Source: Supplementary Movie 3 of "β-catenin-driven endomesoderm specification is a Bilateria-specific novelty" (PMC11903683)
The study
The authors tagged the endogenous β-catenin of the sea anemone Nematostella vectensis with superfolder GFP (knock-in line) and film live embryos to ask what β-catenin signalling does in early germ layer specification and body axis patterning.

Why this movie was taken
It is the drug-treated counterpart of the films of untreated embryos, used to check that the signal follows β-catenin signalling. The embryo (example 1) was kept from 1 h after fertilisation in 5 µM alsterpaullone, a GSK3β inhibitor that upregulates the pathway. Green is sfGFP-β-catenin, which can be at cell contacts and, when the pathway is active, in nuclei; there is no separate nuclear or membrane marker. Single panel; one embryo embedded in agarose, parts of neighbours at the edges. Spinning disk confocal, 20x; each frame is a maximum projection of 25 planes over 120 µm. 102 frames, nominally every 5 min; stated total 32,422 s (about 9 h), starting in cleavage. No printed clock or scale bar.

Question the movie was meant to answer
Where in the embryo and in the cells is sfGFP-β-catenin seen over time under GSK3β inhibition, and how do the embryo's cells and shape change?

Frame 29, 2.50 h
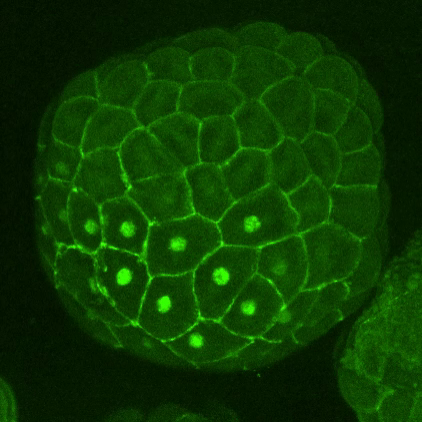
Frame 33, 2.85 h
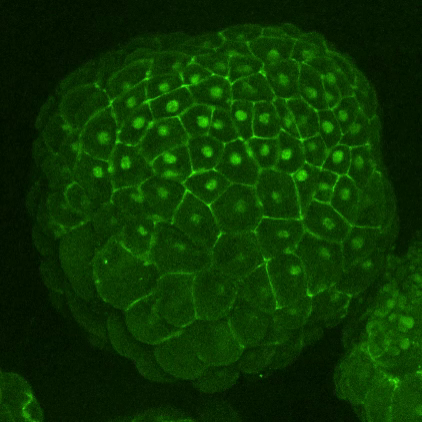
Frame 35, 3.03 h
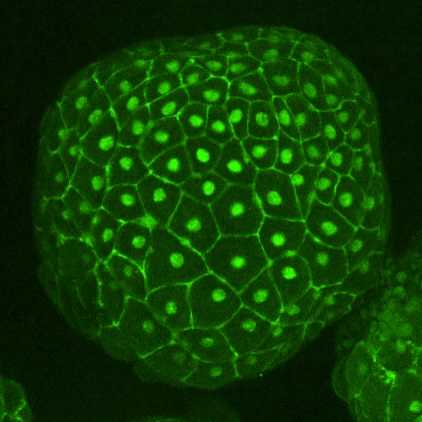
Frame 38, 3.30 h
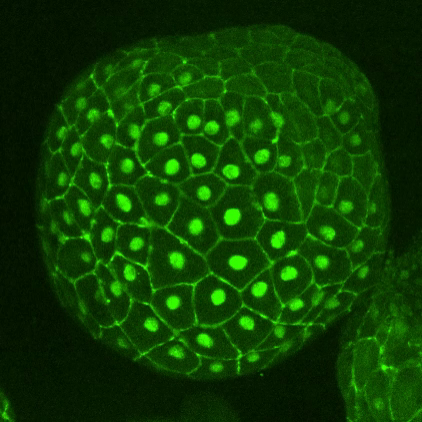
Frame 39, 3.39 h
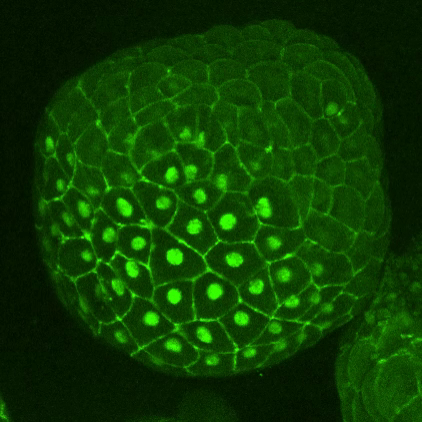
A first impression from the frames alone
Mitotic order inverts: the large cells that divided late in early cleavage become the first to divide. Seen: at 2.50, 3.39-3.57 and 4.55 h the wave starts on the small-cell side and reaches the large central cells later. By 5.89-5.97 h the large central cells lose nuclear β-catenin first, while most smaller cells stay filled. A central patch also opens the next round, at about 7.85-7.94 h. By the notes' timings, the interval between releases is about 1.3 h in the centre (about 4.6 to 5.9 h). On the former leading side it seems longer, because those cells released at about 4.3-4.4 h and many are still filled at 5.97 h. Established: in several animals, cells with a higher nucleus-to-cytoplasm ratio lengthen their cycle earlier. Inference: small cells reached that threshold first and were overtaken by large ones, so the inversion could be a visible sign of size-dependent cycle lengthening. The notes record the changed order but do not offer this explanation. The drug or an axial difference in cycle control could also contribute.

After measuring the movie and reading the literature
Early mitotic lead fades as divisions slow
In one drug-treated sea anemone embryo the side with mostly smaller cells divides first for three rounds, then takes longer per round and loses its lead, so that a central patch opens the fifth round; the cells in that patch are not clearly larger, and size cannot be separated from position.

What fails comes first. The cells that open the fifth round are not shown to be the large ones: of the 10 earliest blocks, 3 belong to the large third and 3 to the small third, and the first 17 of 195 nuclei to disappear are spaced like those that remain (16.5 and 16.2 px). In the only other treated embryo the early leaders keep their lead (6 of the 7 earliest measurable blocks). Lineage tracking with cell volumes, the test that the idea most needs, cannot be done on these projections.

What holds is narrower. β-catenin leaves the nucleus when a cell divides, so local loss of signal times each round. In this embryo the top and right side leads three rounds: 9 of the 10 earliest blocks are the same each time. In the fourth round it is 5 of 10 and in the fifth 2 of 10. Six of the ten leading blocks are in the small-cell third. At frames 67-69 a central patch empties while its surroundings stay filled, and a patch in about the same place opens again at frames 89-91, by eye only. The result is a lost lead more than a reversed order: early-late blocks are ahead by 0.7 frame, and the fifth order barely relates to the early one (rho -0.14). Drift is too small to explain it.

The lead is lost because the leading blocks slow more: 13.1 against 11.9 frames, then 17.9 against 15.8. Some regression to the mean is possible. In the fourth measured round, areas of small cells also take longer in both treated embryos (13.0 against 11.9; 10.2 against 9.2), which suits size-dependent slowing. But in Movie 4 the effect is gone a round later (13.4 against 13.5), and each embryo has one size gradient: turning the size map round matches the correlations (p=0.14-0.25), and removing position weakens them. Size and place cannot be told apart.

Untreated films do not decide, since late rounds are mostly unreadable there. The drug is described as inhibiting Cdk1, and its effect on cycle length was not separated from stage.

The paper mentions desynchronization at about 2000 cells; the figures and passages examined do not measure mitotic order. Longer cycles in smaller cells are known in C. elegans and Xenopus, and waves breaking into patches in zebrafish. The best reading is ordinary loss of synchrony, cause untested. Tracking cells in the original stacks would decide it.

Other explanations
1. Regional or axial cycle control independent of size (about 30%). For: size and position covary (small cells toward 81 degrees, R2 0.52); correlations shrink after removing position; in Movie 4 the early leaders are 3 small and 4 large blocks of 11, so order there follows place more than size. Against: axis not marked in treated embryos.
2. Drug effect on the cycle, as a contributor (about 25%). For: alsterpaullone is described as a Cdk inhibitor, Cdk1 especially (PMC3610382); rounds here take 9.6-16 frames, while the untreated rounds I could read took about 5-9, and one late 14.7-frame value rests on 6% valid area. Stages were not matched. Against: the two treated embryos differ (7.0-13.5 frames in Movie 4), and a uniform drug does not itself give a regional pattern.
3. Random drift of phases with regression to the mean (not excluded, about 20% as a contributor): early order was chosen from rounds 2+3. Against: leaders take 2.1 frames longer in round 5, beyond merely losing the 1.1 frame lead left in round 4.
4. Rotation, focus, bleaching (under 5%): shifts under 6 px; neighbours stay bright.
5. Nuclear loss without division (under 5% to f75): nuclear counts fall 446 to 348 and rise to 495. Less safe later.
6. The unseen hemisphere may lead: not testable.
The shares overlap; contributors are not exclusive.

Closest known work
Nearest opened: PMC4309120, cycle duration follows a power law of cell volume in C. elegans, citing the Xenopus relation after the mid-blastula transition. Same: smaller cells, longer cycles. Differs: lineage-tracked, not cnidarian, no lost lead.
PMC13680386 (opened): zebrafish mitotic pseudo-waves at cycles 8-9 become chaotic local patterns at cycles 10-11, 'as previously reported'. Same: ordered wave, then patches. Differs: fixed fish embryos; overtaking not found in passages read.
PMC3131289 (opened): medaka, unequal cells and asynchrony from cycle 5, not tied to the transition.
PMC8228447 (opened): review of cycle timers.
PMC3610382 (opened): alsterpaullone as Cdk inhibitor.
PMC11151110 (abstract only): the bigger human 2-cell blastomere divides first.
Left as new: only the local measurement, in one treated Nematostella embryo, of a three-round lead being lost. Ref. 32 on normal Nematostella cleavage was not read.

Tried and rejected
Grid points as independent samples: rejected, rotation null gives p=0.13-0.89 for release and 0.14-0.84 for duration over both embryos. One size-duration curve for all rounds: not met. Movie 4 sign change of release against size (+0.28, +0.30, -0.15, -0.30, -0.09; none significant; texture +0.04, +0.18, -0.44, -0.47, -0.33): not taken as an inversion, since the same blocks keep leading. Round 6: dropped, 15 of 29 blocks valid. Untreated texture: small vs large differences mixed (round 4: 8.5/7.7 in Movie 1, 8.8/9.4 in Movie 2; round 5: 8.1/8.7 and 15.3/14.7), valid area 0.06-0.67 in late rounds. Size proxy is unstable between some rounds: correlation -0.36 to 0.78. My first draft said the leading cells took about 17 frames from a size group; now measured directly (17.9).

